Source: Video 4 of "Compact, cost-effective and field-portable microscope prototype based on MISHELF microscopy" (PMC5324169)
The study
The authors build a portable lensless holographic microscope. It lights the sample with infrared, red and blue lasers (780, 660, 405 nm) at once, records one colour-camera hologram per time point, and computes a phase image from it. They test it on a resolution target, live sperm and flowing microbeads.

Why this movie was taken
It is a test on a fast-moving live sample. Diluted swine semen was loaded in a 100 µm thick counting chamber. There is no stain: grey level is the computed optical phase, shown in the negative phase contrast mode, from the three-wavelength method (companion movies show blue light alone and the positive mode). Single panel, no printed clock or scale bar; field about 300 × 300 µm. For scale, a sperm head is about 6 × 9 µm and the whole cell about 55 µm long. Recorded for 2 s, about 10 ms per frame, played slowed at 12.5 fps; images appear duplicated in the file. Cells can lie at different depths in the chamber.

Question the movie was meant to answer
How do the sperm cells move, and how well can their heads and tails be seen against the background?

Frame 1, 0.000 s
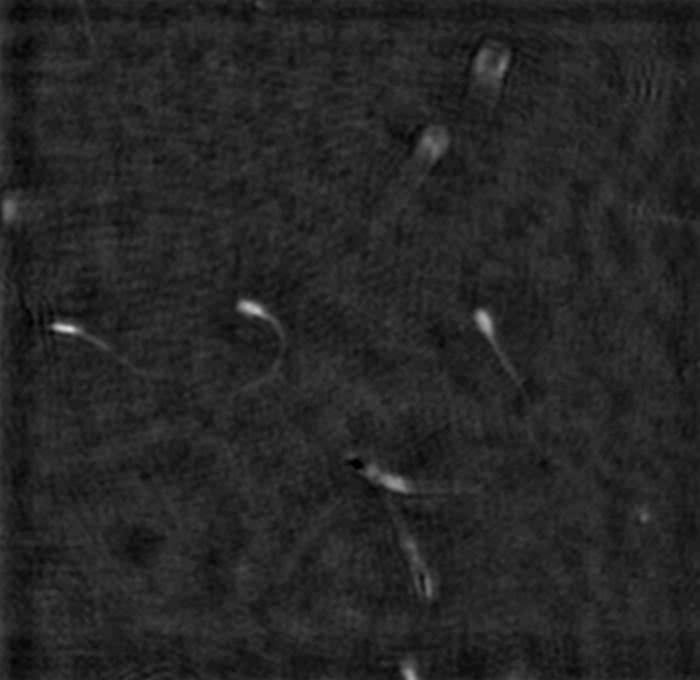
Each boar sperm here is a self-propelled cell. Its flat head packs protamine-condensed DNA beneath an acrosome, the midpiece carries mitochondria, and the long flagellum is built around a 9+2 axoneme. In sperm generally, ATP-driven dynein motors slide neighbouring microtubule doublets on alternating sides, and the sliding becomes bends that travel toward the tail tip. At this scale viscosity overwhelms inertia, so a cell advances only while its flagellum beats. The movie tests whether label-free phase imaging can follow that beat and the resulting swimming at about 10 ms per frame.

The sperm lie scattered at different orientations and probably different depths. Three mid-field cells have crisp heads, which stand out because dense chromatin delays light strongly, while their thin tails fade distally. One flagellum is bent into a deep C behind its head, another curves gently and a third is nearly straight, consistent with different beat phases, though a stiff or immotile tail could look the same. The leftmost of these heads is narrow and bright, probably a flattened head seen edge-on. Two broad, diffuse heads above probably lie out of the reconstructed plane, and two cells below lie close together. One frame cannot show which cells are swimming.

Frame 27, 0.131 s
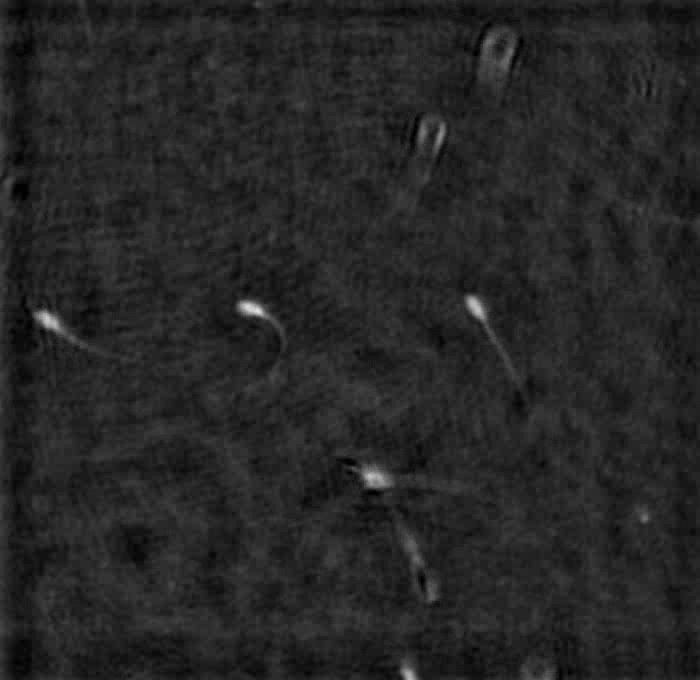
Several sperm are now clearly swimming, head first and rolling or rocking as they go, while others stay put. The leftmost mid-field cell and the straight-tailed cell each advance roughly 8 µm, about 60 µm/s. The straight-tailed cell's head swings and narrows to a thin edge midway, then broadens and tilts back; the leftmost head changes from a narrow streak to a broad oval. Because a boar head is flat, this fits rotation about the long axis, probably driven by a flagellar beat with an out-of-plane component. The swing is the head's recoil against the tail's side-to-side thrust.

The cell with the deep C keeps its head in place and its bend almost fixed, so the curve now looks like a stiff, non-propulsive tail rather than a beat phase. It may be immotile or stuck. In the lower group, one sperm's bright head advances about 8 µm with its own tail trailing behind, toward a head-sized body at the far end of a stationary neighbour. That body stays put while it flips between dark and striped, probably phase artefact in a thick structure. Of the defocused upper pair, the topmost gains about 7 µm, as fast as the focused swimmers, and its companion only about 3 µm.

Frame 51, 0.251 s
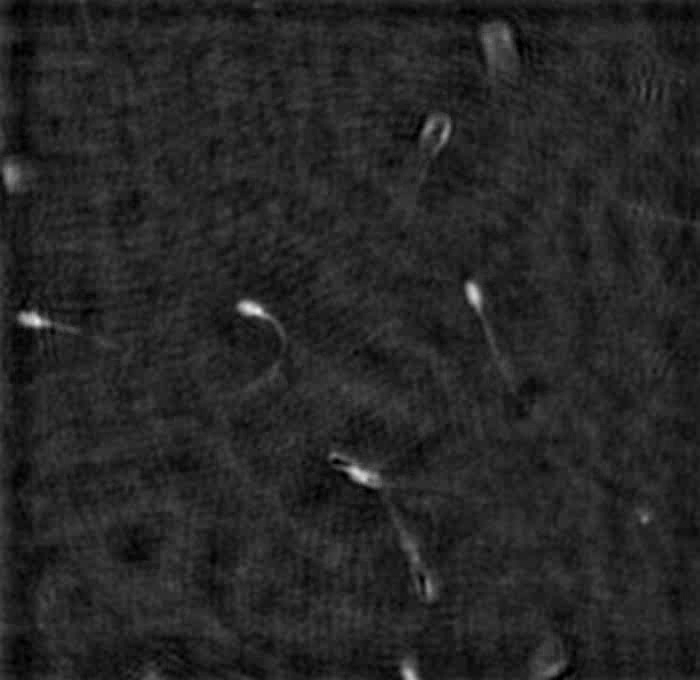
The swimming sperm keep advancing while their flat heads turn. The leftmost cell covers about 7 µm and the straight-tailed cell about 6 µm (near 50–60 µm/s), while both heads pass from oval to a faint thin sliver and back to oval. The stuck C-shaped cell's head stays bright throughout, so the flip belongs to the swimmers, although their dimming probably also involves phase reconstruction. The straight-tailed head was also thin about 0.12 s earlier, and it leaned the other way then. If each sliver is an edge-on view, half a turn takes about 0.12 s, or about 4 turns per second, and the opposite lean is what half a turn of a slightly bent cell would give; rocking remains possible. Its head axis also swings across the path as the proximal tail bends and restraightens, fitting recoil from the beat.

In the lower group, the swimmer's bright head gains about 7 µm and closes on the dark-cored body, which does not travel with it. The swimmer's tail still trails across the stationary neighbour's shaft, so two cells overlap in projection here, perhaps at different depths. The C-shaped cell gains no ground, supporting a non-propulsive flagellum.

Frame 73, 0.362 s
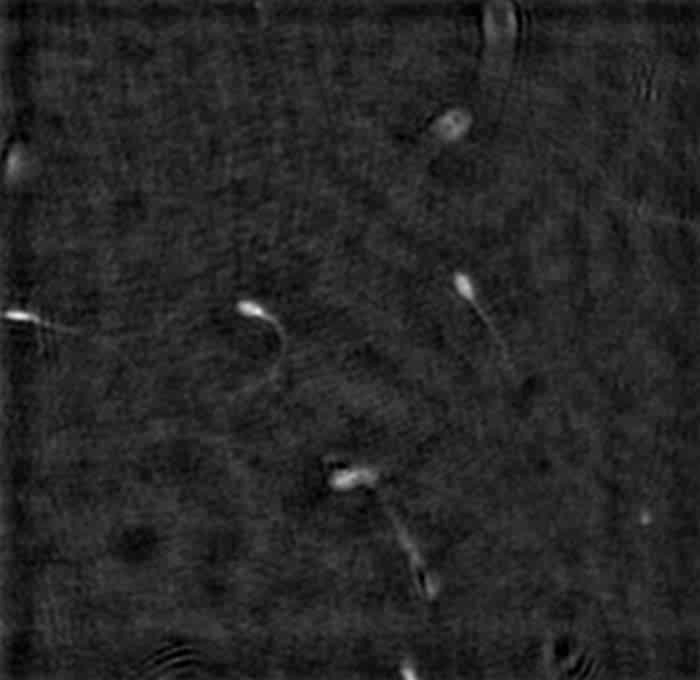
The swimmers keep converting flagellar bending into forward progress with periodic rolling or rocking. The leftmost sperm advances about 6–7 µm (near 60 µm/s) and the straight-tailed sperm about 5 µm (near 45 µm/s). The straight-tailed head is a sliver near 0.30 s, about 0.11 s after its last, and broad again by 0.34 s; the leftmost head thins slightly later, so each cell keeps its own phase. This repeat, with the head again leaning the opposite way, supports a regular roll of the flat head, though rocking is still possible. The straight-tailed cell's proximal flagellum alternately curves and straightens as its head swings, consistent with recoil.

In the lower group, the swimmer's head slides over the fixed body at the neighbour's far end. Near 0.34 s the two merge into what looks like one long bright head; by 0.362 s the swimmer's head is separating to one side while the dark-cored body remains. The overlap hides most of its progress, and nothing shows whether the cells touch. The C-shaped cell remains fixed.

The topmost defocused sperm advances about 6 µm and its companion about 5 µm; the companion's head shifts sideways and reorients, probably turning or tilting.

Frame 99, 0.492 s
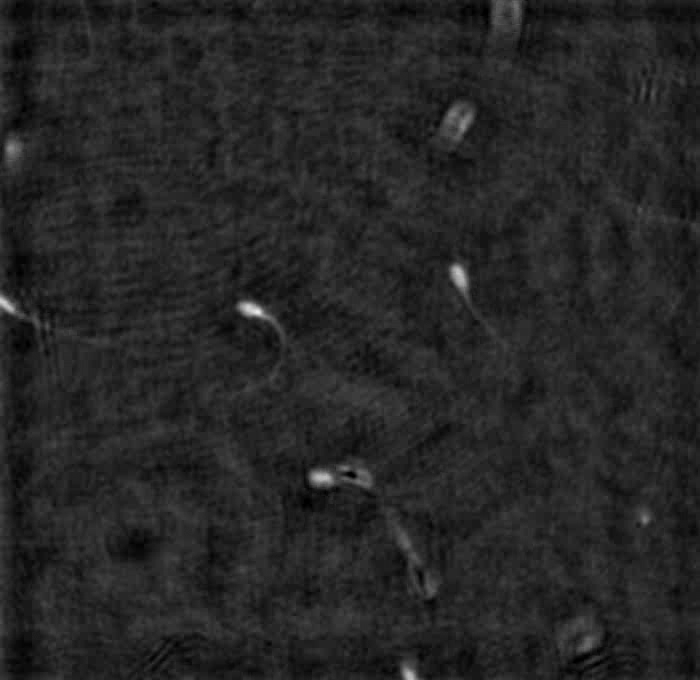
The lower crossing sperm now drives past the far end of its stationary neighbour. Its bright head swings to one side of the fixed dark-cored body at 0.39–0.40 s and back, goes striped and dim at about 0.42–0.46 s, and reappears bright about 11 µm ahead of where it began. The dark-cored body stays put behind it, so it belongs to the neighbour or to another cell lying there, and not to the swimmer.

The straight-tailed sperm keeps rolling or rocking: its head is a sliver at 0.42–0.45 s, dark-outlined near 0.45 s, and broad again by 0.49 s, repeating at roughly the earlier interval. It gains about 5 µm (near 40 µm/s), a little slower than before, perhaps because its flagellum is beating less effectively or its path tilts in depth. The leftmost sperm's head turns obliquely as it leaves the field. A defocused sperm near the lower edge advances about 9 µm and the remaining upper one about 7 µm, so swimming continues at other depths. The C-shaped cell remains fixed.

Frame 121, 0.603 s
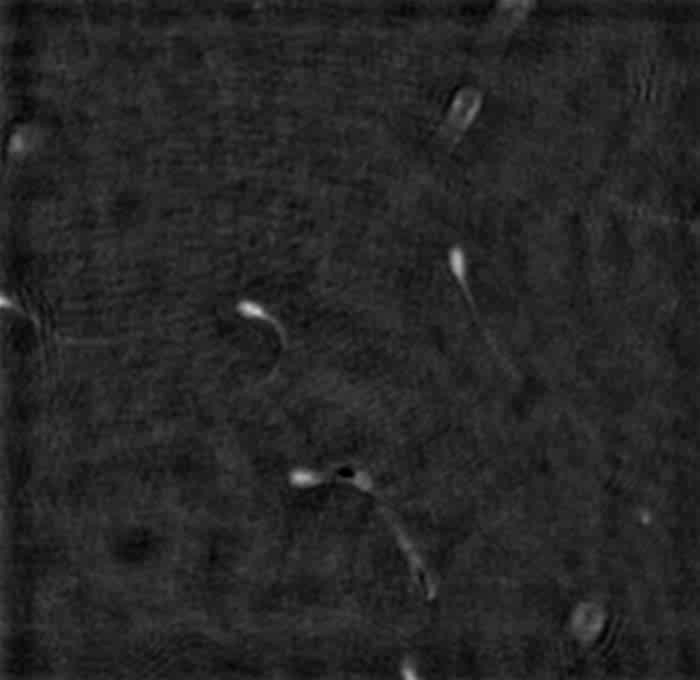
The sperm at several depths keep swimming head first at a steady pace. The straight-tailed cell advances about 5 µm (near 45 µm/s) once its side-to-side head swing is averaged out, so its flagellar thrust has hardly changed. Its head narrows to a sliver near 0.56 s and is broad again by 0.603 s, roughly 0.13 s after the previous thinning. If these are edge-on views half a turn apart, it rolls at nearly 4 turns per second; rocking would look similar.

The lower crossing sperm shows a comparable cycle: its head fades into stripes, turns dark near 0.58 s, then returns bright about 7 µm ahead. The dark phase is probably a reconstruction error as the head's optical thickness changes. A gap now separates it from the fixed body behind, supporting separate cells. The fixed body could be a second head or a coiled tail end: the stationary cell's own head lies at the opposite end of the shaft, and the whole structure spans about 70 µm, longer than one sperm.

The remaining upper defocused sperm gains 4–5 µm and the lower-edge one about 8 µm, while the C-shaped cell stays fixed.

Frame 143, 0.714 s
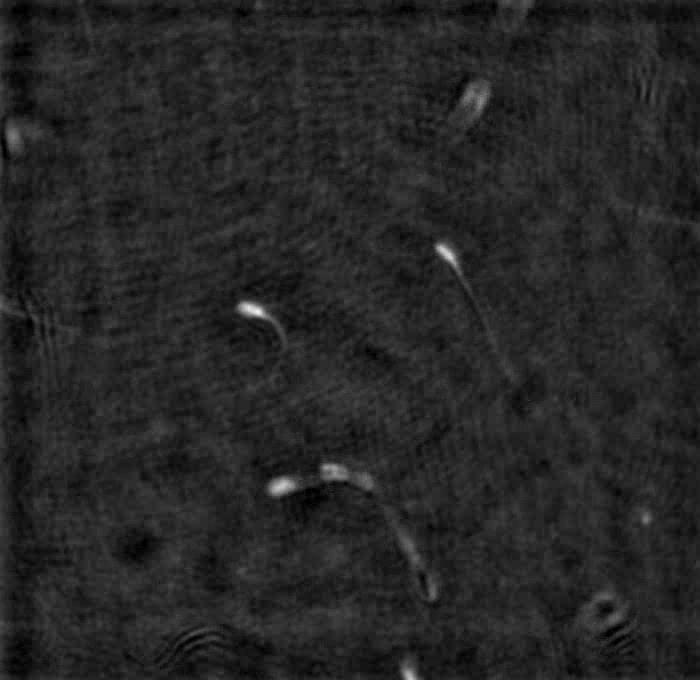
The swimming sperm keep coupling forward thrust to a roll or rock of the flat head, and the lower crossing sperm is the faster of the two focused swimmers, moving about 8 µm (near 75 µm/s). Its head swings widely as its path bends away from the neighbour. Its head splits into a dark-lined sliver at 0.693 s and is whole again by 0.714 s, about 0.11 s after its last dark phase. The straight-tailed sperm thins at the same moment, about 0.125 s after its previous thinning. It gains about 5–6 µm while its head swings from nearly in line with its path to oblique, fitting recoil. The C-shaped cell's head stays bright and fixed, so a whole-field fault is unlikely.

Behind the crossing sperm, the fixed body alternates bright, dark and bright again without advancing. At its brightest it comes close to a sperm head and far exceeds any flagellum in view, so a bend passing along a thin tail is an unlikely source; a stuck head that rocks, or a coiled tail end, fits better.

The upper and lower-right defocused sperm advance about 5 and 9 µm.

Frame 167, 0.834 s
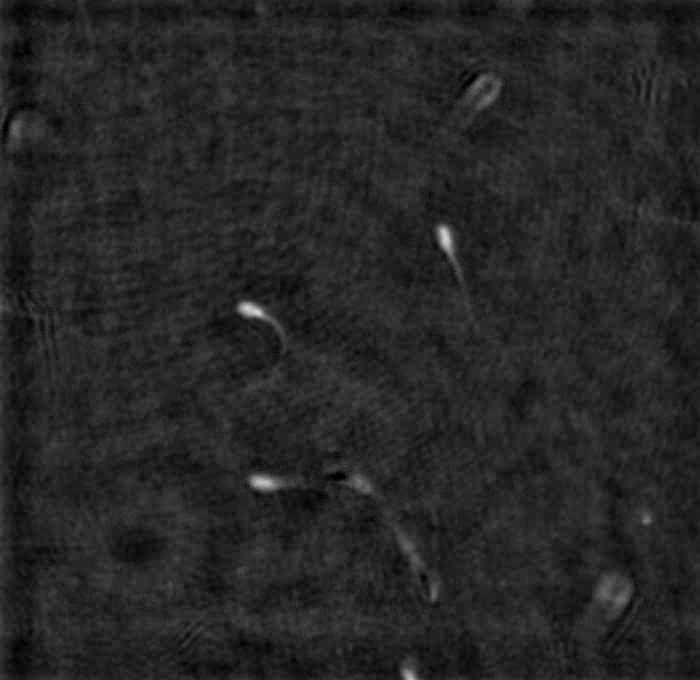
The free sperm keep swimming by coupling the flagellar beat to head recoil and roll. The straight-tailed cell advances about 7 µm (near 55 µm/s). Its head swings almost into line with its path by 0.754 s, partly back by 0.774 s, then thins and inverts at 0.80–0.814 s, about 0.12 s after its last sliver. The lower crossing sperm moves about 8–9 µm (near 70 µm/s), its pace unchanged. Its head tilts away with a bent proximal tail at 0.754 s, realigns, then splits and darkens at 0.794–0.814 s. These repeats support half-turns at roughly 4 rolls per second, though rocking remains possible.

The body behind it stays put yet alternates bright and dark about every 0.08 s. Its head-like size, brightness and fixed position make a tethered sperm with a still-beating flagellum the likeliest reading, although a coiled tail end is not excluded.

The straight-tailed cell's distal flagellum fades, probably as it leaves focus. Defocused swimmers advance about 5–9 µm, while the C-shaped cell remains fixed.

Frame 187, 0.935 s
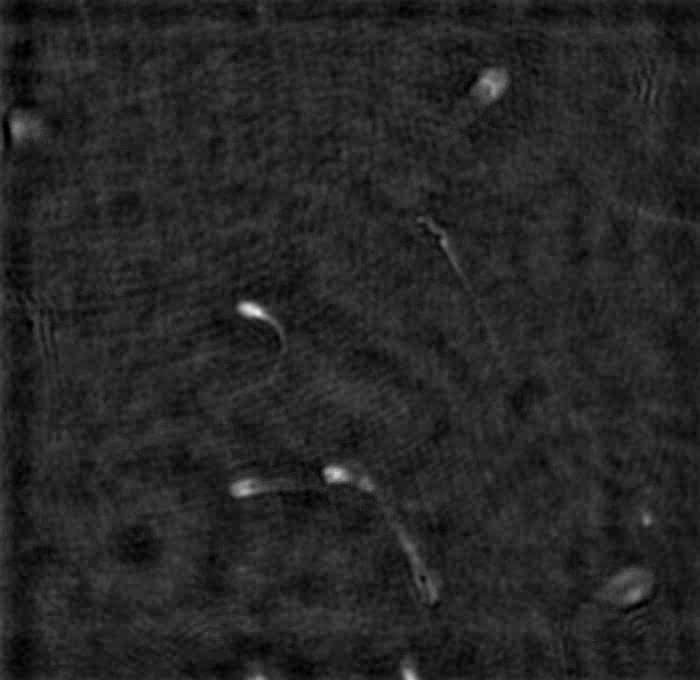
The free sperm keep swimming, with the flagellum swinging the head several times within each slower roll or rock cycle. The lower crossing sperm advances about 6–7 µm (near 60 µm/s), and its wide head swing makes its tip seem to move faster. Its proximal tail arches as the head tilts near 0.865 and 0.895 s and straightens in between, so recoil outpaces the roll. Its head turns dark-slit at 0.92 s, about 0.11–0.12 s after its last dark phase. The straight-tailed sperm gains about 5 µm and becomes a sliver at 0.92–0.935 s, at a similar interval, while its distal flagellum reappears faintly.

The fixed body behind the crossing sperm brightens into a head-like shape by 0.869 s, becomes striped, then brightens again. With the shaft it joins and the head at the far end, it spans about 70 µm, longer than one sperm. Two overlapping cells, one probably tethered and rocking, fit this best.

Defocused swimmers advance about 4–6 µm, while the C-shaped cell's head stays fixed and bright.

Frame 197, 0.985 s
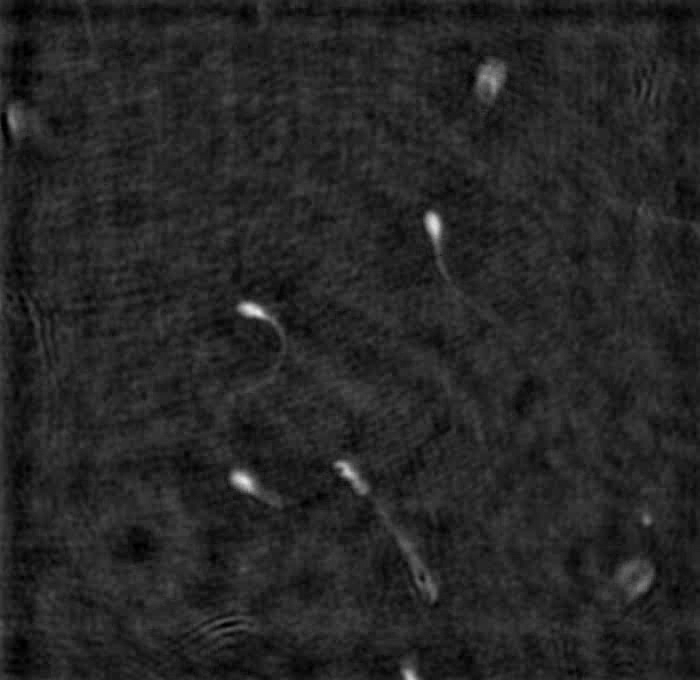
The flagellar beat stands out here from the slower roll or rock. Both focused swimmers show broad heads from 0.945 s and no new sliver phase. The crossing sperm's head tilts across its path near 0.955 s, swings back by 0.965–0.975 s and tilts again at 0.985 s, with the proximal tail curving behind it, and the straight-tailed head reaches its most upright position at about the same two moments. That is one recoil about every 30 ms, as in the crossing sperm's earlier arches. It suggests a beat in the low-to-middle 30s of hertz, or several beats per body turn, though three images per cycle cannot fix the rate.

The crossing sperm gains only about 3 µm, and the swing obscures its progress; with the swing averaged out its pace is near 60 µm/s, so it has not clearly slowed. The body behind it stays bright and angled until 0.955 s, then becomes striped and lines up with its shaft without advancing, which favours a tethered, rocking sperm. Defocused swimmers gain about 2–4 µm; the C-shaped cell stays fixed.

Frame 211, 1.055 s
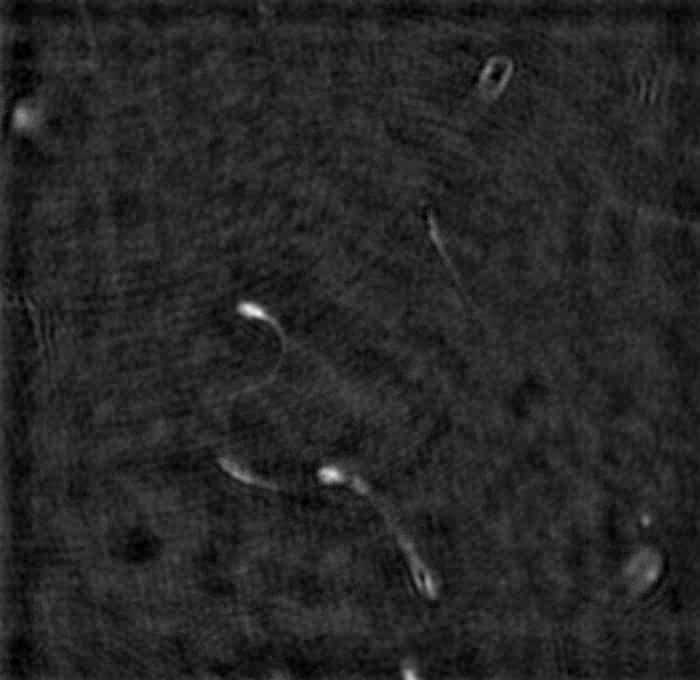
The beat and the slower roll or rock both show in this interval. The straight-tailed sperm's head stands upright near 0.985, 1.015 and 1.045 s and leans between, again a recoil about every 30 ms; the crossing sperm swings at a similar pace. The straight-tailed head narrows from about 1.03 s and is a dark-tipped sliver at 1.055 s, while the crossing sperm's dims to a curved streak. Both come about 0.12–0.14 s after their last slivers, so the cycle continues. The straight-tailed cell advances about 3–4 µm and the crossing cell about 5–6 µm.

The fixed body changes from striped to a bright head by 1.045 s, bending sideways by a few micrometres at a neck while its base stays put. This strengthens the case for a tethered sperm with an active tail. Defocused swimmers gain about 3–5 µm, two passing through dark-cored phases at different times; the C-shaped cell stays fixed.

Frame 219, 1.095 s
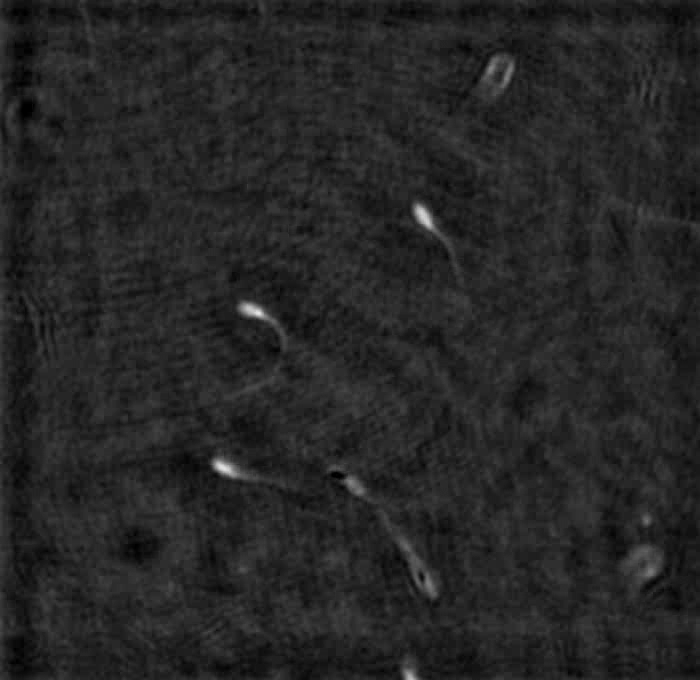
The free sperm finish one edge-on phase of the roll or rock and turn broad again, while the flagellar beat keeps swinging their heads. The straight-tailed sperm's head is still a dark-tipped sliver at 1.070 s, regains brightness from 1.075 s and is a full teardrop by 1.090 s. By 1.095 s it leans, with the proximal tail arched behind it, as expected for recoil. The crossing sperm's dim, curved head recovers over the same 20–25 ms. Both tips shift only about 3–5 µm, partly sideways swing, so a speed from this interval would be unreliable.

The tethered sperm does the reverse: its bright head splits at 1.075 s and is dark by 1.090 s, while the lobe behind stays bright and in place. It passed through a striped phase about 0.1 s earlier, so it probably rolls or rocks at a rate like the swimmers' without advancing.

The C-shaped cell's head and main bend stay fixed. Its distal tail looks straighter and clearer, perhaps from weak residual movement or a change in focus.

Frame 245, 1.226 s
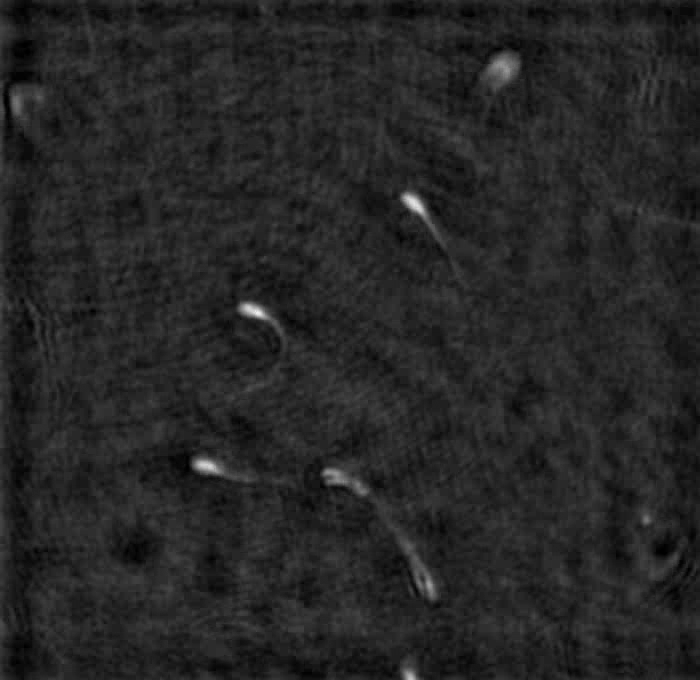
The free sperm complete another roll or rock cycle while still swimming forward. The crossing cell advances about 9–10 µm (near 75 µm/s) and the straight-tailed cell about 6 µm (near 50 µm/s). The straight-tailed head narrows from about 1.17 s, is faintest near 1.196 s, is still a bent sliver at 1.206 s and is broad again by 1.226 s. The crossing cell's head stays broad until about 1.18 s, turns dark at 1.196–1.206 s and then recovers. Both come about 0.13 s after the last sliver, so the rate remains just under 4 turns per second if each sliver marks half a turn.

The tethered sperm cycles slightly faster: its head is dark until 1.116 s, bright at 1.141–1.161 s, dark again by 1.181 s and striped by 1.226 s, about 0.09–0.1 s per cycle. A rocking about its attachment, set by its own beat and the stiffness of the tether, would explain a pace of its own.

The C-shaped cell stays fixed and its distal tail fades again, so the earlier clarity probably reflected focus or phase noise.

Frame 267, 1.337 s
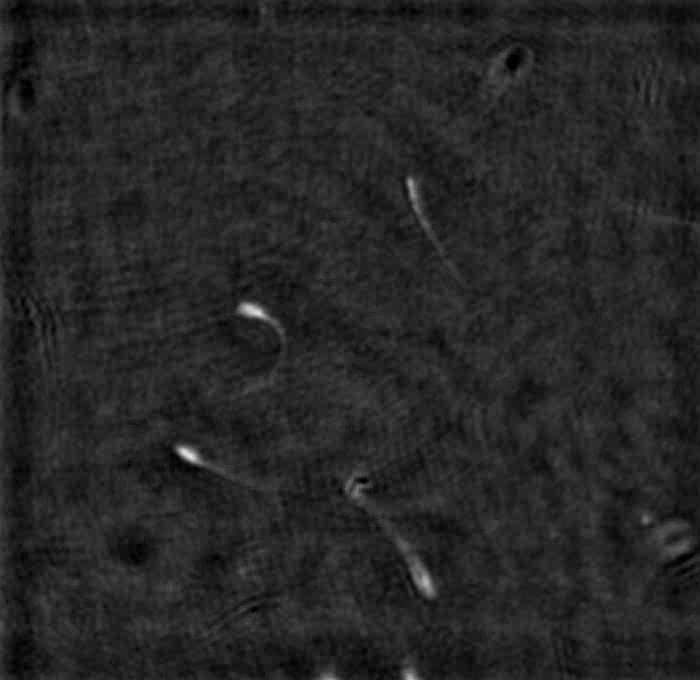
The free sperm complete another roll or rock cycle while still driving forward at their usual pace. The straight-tailed cell advances about 5 µm (near 46 µm/s) and the crossing cell about 8 µm (near 70 µm/s). Both heads are slivers at about 1.31–1.33 s, 0.11–0.14 s after the last ones. The crossing head is broad by 1.337 s, while the straight-tailed head is still thin and runs smoothly into its curved tail. They lie nearly 150 µm apart, so this near-synchrony probably reflects similar roll rates rather than coupling. The lower-right swimmer is bright at 1.317 s and the C-shaped cell is unchanged, which argues against a whole-field fault.

The tethered sperm's head is bright at 1.246–1.261 s, about 0.1 s after its previous bright phase, then breaks into a compact dark-cored form by 1.317 s. Its attached end stays put, supporting rocking about an anchor. At the opposite end of the shaft, the stationary cell's own head turns from dark-cored to bright, so it has probably tilted or shifted in depth without travelling.

A head tip shows at the lower border from 1.261 s, beside the fixed head that has lain there since the start, and the upper defocused swimmer gains about 4 µm as its core darkens.

